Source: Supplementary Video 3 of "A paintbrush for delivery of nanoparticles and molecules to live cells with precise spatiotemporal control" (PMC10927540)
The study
The authors built a brush from two adjacent glass micropipettes, one injecting and one aspirating, so that reagent stays in a small confined flow that can be touched to part of a live cell. They test it with dyes, drugs, proteins and particles.

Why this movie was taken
It applies the brush to transferrin, the iron-carrying ligand of the transferrin receptor. A live COS-7 cell overexpresses HaloTag clathrin light chain stained with OregonGreen (green). Transferrin-Alexa Fluor 647 (pink/magenta) is brushed onto a peripheral region; the text describes a single 30 s delivery, but its start and stop are not marked in the frames shown. Single view, two-channel confocal overlay, at room temperature. The printed clock runs from 0 to 120 s over 13 frames, about 10 s apart if evenly spaced. Scale bar 2 µm.

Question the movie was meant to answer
Where and when does transferrin signal appear on the cell, and how is it arranged relative to clathrin?

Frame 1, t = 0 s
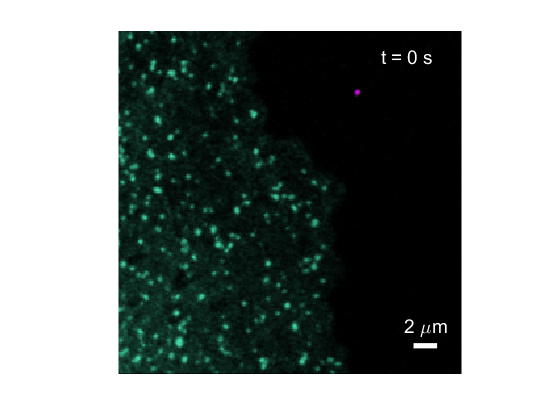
This is the thin edge of a COS-7 cell, where the plasma membrane continually builds clathrin-coated pits to take in receptors and their cargo. In other work, iron-loaded transferrin binds its receptor at the surface, and the receptor's cytoplasmic tail engages the adaptor AP2, which gathers it into pits. Dynamin cuts the coated vesicle free, usually within a minute or two of the pit starting, and the coat then falls off. Iron is released in acidic endosomes, and the receptor recycles still carrying apo-transferrin. Brushing labelled ligand onto one patch of the edge asks where it binds first and whether it then collects at clathrin.

At this moment the endocytic machinery is in place but has no labelled cargo. Clathrin light chain marks many separate, diffraction-limited puncta reaching almost to the cell margin, probably coated pits and vesicles, with a few larger ones that may be clusters or plaques. The dim haze between them is probably unassembled cytosolic clathrin, and it outlines the lamella. One frame cannot show which puncta are growing or about to pinch off. Transferrin is not detectable on the cell; the lone spot in its channel lies beyond the margin, so it is not receptor-bound here, and may be a stray aggregate or a position mark.

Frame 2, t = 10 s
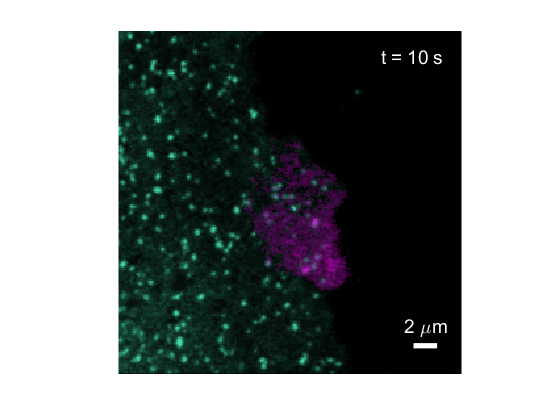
Transferrin has reached one stretch of the cell edge, where it is probably binding receptors already on the plasma membrane. Within 10 s it covers a patch roughly 9 by 13 µm that stops at the cell margin, with almost no signal in the fluid beyond, as expected if most of what we see is held by the cell; the display hides weak signal, so dilute free ligand cannot be excluded. The inland border, which follows no visible cell structure, probably traces the brush's flow; receptor diffusion would have blurred it little so far.

Most transferrin is diffuse, suggesting receptors spread over the membrane. Three or so clathrin puncta stand out clearly, which could mean receptors gathered in those pits beforehand, since transferrin receptors are taken up constitutively. But the coats in the patch taken together are not yet richer in transferrin than the membrane around them, so pre-gathering is only a possibility here. Clathrin's layout is unchanged, so nothing here demonstrates uptake.

The lone off-cell spot now shows in the clathrin channel, making a stray particle more likely than a position mark.

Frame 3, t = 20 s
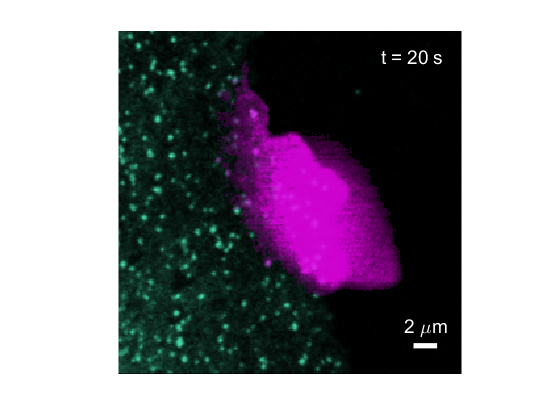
Receptors on this stretch of edge are now loading with transferrin, while free ligand is probably visible too. A zone extends about 5 µm past the margin, where there is no cell; it is most likely the brush's confined stream, though ligand stuck to glass would look similar. At one end, the labelling on the cell and the zone in the fluid stop at nearly the same line, as expected if the stream sets the edge of the patch. The cell is brighter than the fluid beside it, but its signal is clipped while the fluid just outside is already close to the ceiling in places, so how much more the cell holds, and its arrangement, cannot be read.

The fainter flank is more informative. Transferrin has spread about 6 µm along the edge, too far for receptor diffusion in 10 s, so ligand in solution probably carried it. There, roughly half of the coats stand out above the membrane around them, including a large one near the margin and one at the inner border that has brightened. This fits receptors pre-gathered in pits, although quick capture of diffusing receptors could add to it. Clathrin elsewhere keeps its pattern, and uptake remains unshown.

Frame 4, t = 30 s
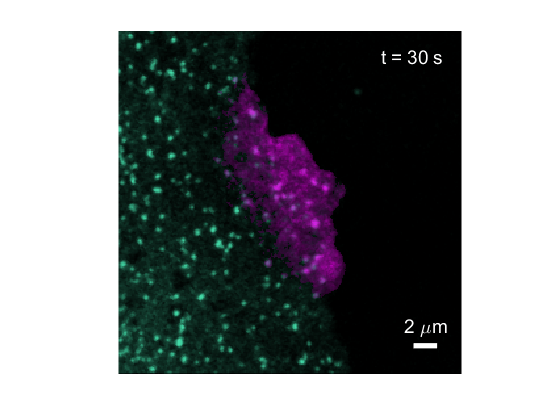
Transferrin is now left on the cell, mostly as a diffuse layer, and clathrin coats stand out above it. The off-cell zone has vanished within 10 s, which fits a stream of free ligand that stopped or moved away, and argues against ligand stuck to glass. The patch itself has dimmed out of saturation but keeps its outline up to the margin. Loss of free ligand above the membrane probably explains most of the dimming, since the fluid alone was about as bright as what the cell retains; some weakly held ligand may also have washed off.

The arrangement is now readable: transferrin puncta stand on a diffuse background that is probably receptor-bound ligand on open membrane. About two thirds of the coats in the patch are richer in transferrin than their surroundings, far more than chance placement gives, so receptors are concentrated at existing coats. Fewer than half of the transferrin puncta sit on a distinct clathrin punctum, however, so not every bright spot is a coat. Enrichment is uneven, and the inland punctum that had brightened is weaker again. These coats could be open pits or freshly closed vesicles; this frame cannot tell which.

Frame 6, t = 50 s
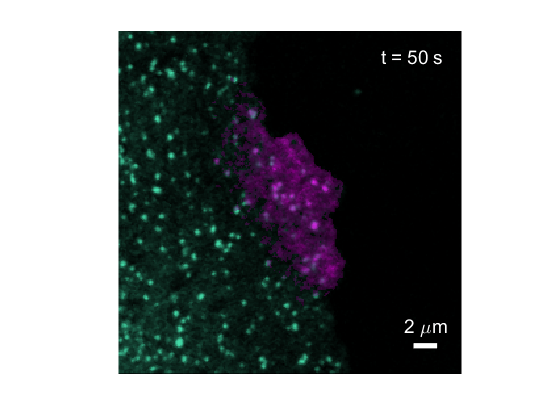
Transferrin is thinning out on the open membrane faster than at the clathrin coats, so the contrast between the two is growing. The diffuse signal in the middle of the patch falls by about an eighth, the coats by somewhat less, and the patch's inland border, especially along its fainter flank, has frayed into scattered specks. Receptors diffusing out of the patch and mixing with unlabelled neighbours probably contribute, since 20 s is enough for them to move a few micrometres. Ligand loss, bleaching and capture by pits could add to the fading, and a display cutoff makes a shallow gradient look ragged.

Several clusters, including a central group and a bright one near the margin, stay in place throughout, as expected for receptors held by coats. A 20 s stay fits the life of a productive coated pit, 20-60 s in other cells [PMC6279376], perhaps longer at room temperature. The bright near-margin cluster looks poor in clathrin only because the transferrin overlay hides the clathrin beneath it; its coat is about as strong as before delivery. A faint coat just inland of the patch now carries a distinct transferrin spot. No cluster clearly loses its coat or moves inward, so uptake is still unproven.

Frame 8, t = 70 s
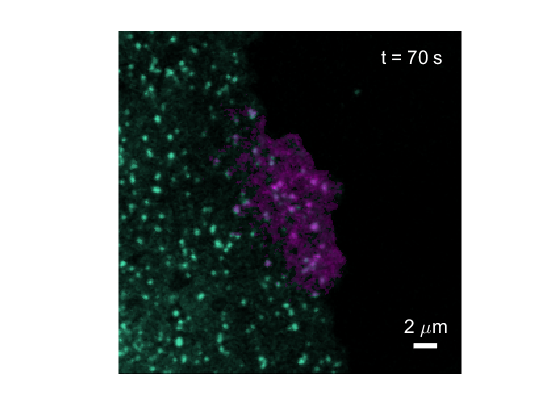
Labelled receptors keep thinning out on the open membrane, while coats just inland of the patch now seem to be catching some of them. The diffuse transferrin changes little over the first 10 s, then drops by about a tenth and breaks into gaps. Clathrin-associated transferrin drops by a similar share in the same step while clathrin itself does not, so part of it is probably a change in how the transferrin channel was recorded, made more conspicuous by the display cutoff, rather than a sudden loss of ligand.

Against that dimming, the clathrin punctum at the inner border gains transferrin without any change in its clathrin, and its neighbour just beyond becomes faintly labelled. The faint inland coat that had acquired transferrin still holds it. With free ligand apparently gone, the likeliest supply is receptors diffusing out of the patch and being trapped by existing coats, although small inbound endosomes could look similar.

The bright cluster near the margin keeps both its transferrin and its coat; the clathrin shows through more plainly now because the transferrin over it is weaker. The central group persists in place. Without a tracked coat loss or inward run, internalization is still not shown.

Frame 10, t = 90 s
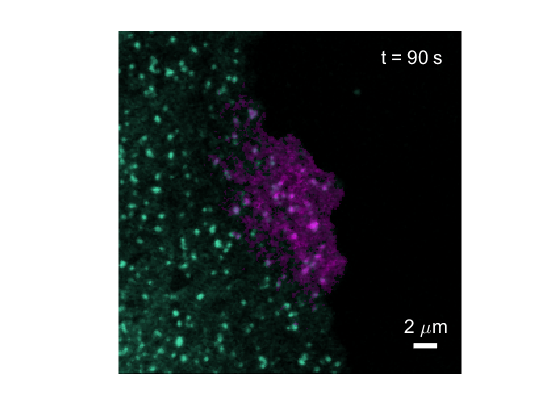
Labelled transferrin is still spreading outward with its receptors, and the spread is now clearer than the fading. The diffuse area shrinks slightly in the first 10 s without getting dimmer in its middle, then returns about 8% brighter and beyond its earlier inland border. Bleached or departed ligand could not reverse like that, and the fluid beyond the margin stays dark, so a second delivery has no support. Membrane and coats brighten together while clathrin keeps its level and sharpness, so a change in the transferrin channel's recording is more likely than refocusing. It does not explain everything: label 1-3 µm outside the 30 s patch is more extensive than at 60 s, when the middle was as bright.

Transferrin also now tints clathrin puncta about 2-3 µm past the patch's end along the edge, where none was detectable at 70 s, which fits diffusing receptors meeting existing coats. Several clusters, including the central group and the inner-border punctum, hold position, so coats or other slow structures probably still restrain them. The bright near-margin cluster is again richer in transferrin, but its clathrin has not fallen, so it has not uncoated. Uptake remains unproven.

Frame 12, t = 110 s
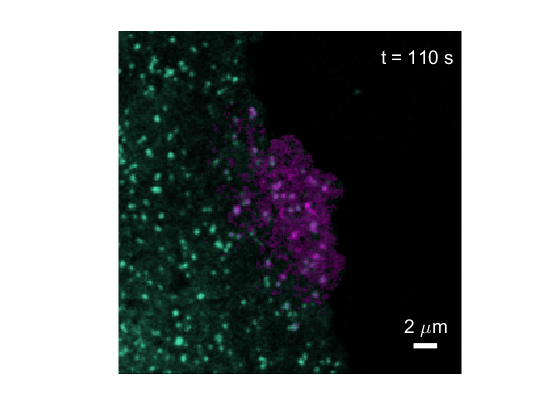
Transferrin at the coats beyond the patch holds or grows while the diffuse signal fades again, which fits labelled receptors spreading out and being retained by clathrin. The inner-border punctum stays in place and gains transferrin on an unchanged coat as the membrane around it thins to specks. A clathrin punctum past the patch's end along the edge is also more clearly labelled. A uniform focus or display change would not raise these while dimming the rest. The brighter diffuse signal at 90 s did not last, so it was probably a brief imaging fluctuation.

One coat behaves differently. The faint inland coat that had carried a transferrin spot since 50 s loses nearly all of it in the last 10 s, while its clathrin stays at the same site. Its cargo could have left in a vesicle budding from a longer-lived coat, or simply diffused off or moved out of focus; no path is seen.

The bright near-margin cluster holds its coat as its transferrin weakens. A bright transferrin spot nearly 2 µm from it along the margin brightens again on a faint clathrin punctum that has been there since before delivery, so it need not be a vesicle that left the cluster. Uptake therefore remains unproven.

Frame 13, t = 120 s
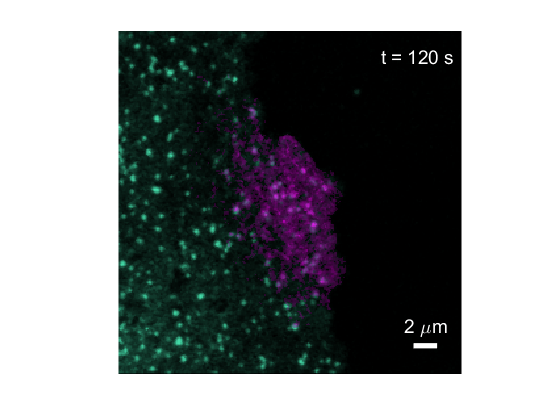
Labelled transferrin is still spreading with its receptors while many coats hold theirs. The diffuse signal returns, especially along the fainter flank, with specks farther inland; fluid outside stays dark, so redelivery has no support. The middle of the patch brightens by only about 4%, yet 2-3 µm outside the original patch, where nothing was visible at 30 s, transferrin now shows over about 7% of the membrane. That is net outward movement of a bound, mobile pool, with small recording changes lifting its faint edge in and out of view.

The central group and inner-border punctum stay in place, and a clathrin punctum on the inland flank is more strongly labelled, consistent with capture of diffusing receptors. The near-margin cluster regains transferrin beside its clathrin. One bright spot inside the patch fades, but it sits on a faint, unchanged clathrin punctum and has brightened and dimmed there before, so its fading is not evidence of departure.

Over two minutes, transferrin bound locally within 10 s, then persisted as a diffuse membrane-like pool plus clusters, many at clathrin. Nearly nine in ten coats in the patch kept clathrin at the same site throughout, as did most coats elsewhere, so brushing did not visibly speed their turnover. Internalization is plausible on this timescale, but not demonstrated.

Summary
Clathrin coats on the plasma membrane gather transferrin receptors for uptake. In other work, the receptor's tail binds AP2, and the coated vesicle then pinches off. Here clathrin puncta fill the thin COS-7 edge at 0 s, with no transferrin detectable on the cell. By 10 s transferrin covers one stretch of edge, about 9 by 13 µm, almost all of it diffuse; a few coats stand out, but coats as a group are not yet enriched. At 20 s the patch saturates and probable free ligand extends past the margin, with roughly half of the coats on the unsaturated flank already enriched. By 30 s the free ligand is gone and about two thirds of the coats in the patch are richer in transferrin than the membrane around them. The diffuse signal, probably receptors on open membrane, then dims faster than the coats. From 70 to 120 s the whole transferrin channel fluctuates by about a tenth while clathrin does not, so that is probably a recording change. Beneath it, label spreads: coats at and beyond the border gain transferrin and specks reach 2-3 µm outside the 30 s patch. Most coats hold position for the full two minutes. No tracked event shows a vesicle leaving the membrane.

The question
The movie answers this partly. Where and when is clear: transferrin is absent at 0 s and confined to the brushed edge by 10 s. It stays largely local to 120 s, spreading only a few micrometres after free ligand disappears. Arrangement is partly resolved: frames from 30 s on show a diffuse, membrane-like pool plus bright clusters. About two thirds of the coats in the patch are enriched, against about one in twenty expected by chance at 30 s, but only 30-40% of transferrin puncta lie on a distinct clathrin punctum. Coats are only about 1.2-1.3 times as bright in transferrin as the membrane between them, so most visible ligand is not at coats. The saturated 20 s frame cannot settle this. The transferrin overlay partly hides clathrin beneath it, so apparent loss or gain of clathrin at bright clusters is unreliable unless that is allowed for; weak transferrin is not displayed at all. Receptor binding is inferred, because no competition control is shown, and internalization is not demonstrated.

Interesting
First, clathrin puncta 2-3 µm past the patch's end pick up transferrin between 70 and 90 s and gain more by 120 s, and a coat at the inner border gains steadily from 40 s while its own clathrin stays constant. Existing coats may trap receptors arriving by diffusion; the distance is plausible for a membrane protein. I am moderately sure, since endosomes could look similar. Single-receptor tracking, or a receptor mutant unable to bind AP2, would test it.

Second, 29 of 33 clathrin puncta in the patch, and about 80% of those elsewhere, keep clathrin at the same site for the full 120 s. In other cells, pits containing transferrin last about 30 s on average [PMC6279376]. These may be plaques, which can be long-lived and can also serve as sites where vesicles form [PMC5511353], or pits slowed by room temperature or clathrin overexpression. I am fairly sure of the persistence but not the cause, since replacement at the same site between frames is possible. One faint inland coat carries a transferrin spot from 50 to 100 s and then loses it within 10 s while its clathrin remains, as vesicle budding from a lasting coat would look, but one case without a path proves nothing. TIRF imaging at 37 °C with endogenously tagged clathrin and dynamin would help.

Third, neighbouring coats in the patch carry very different amounts of transferrin. Cargo choice, coat age or poor ligand access beneath the cell could explain this. I am unsure which; AP2 co-imaging, optical sectioning and an acid wash would separate them.

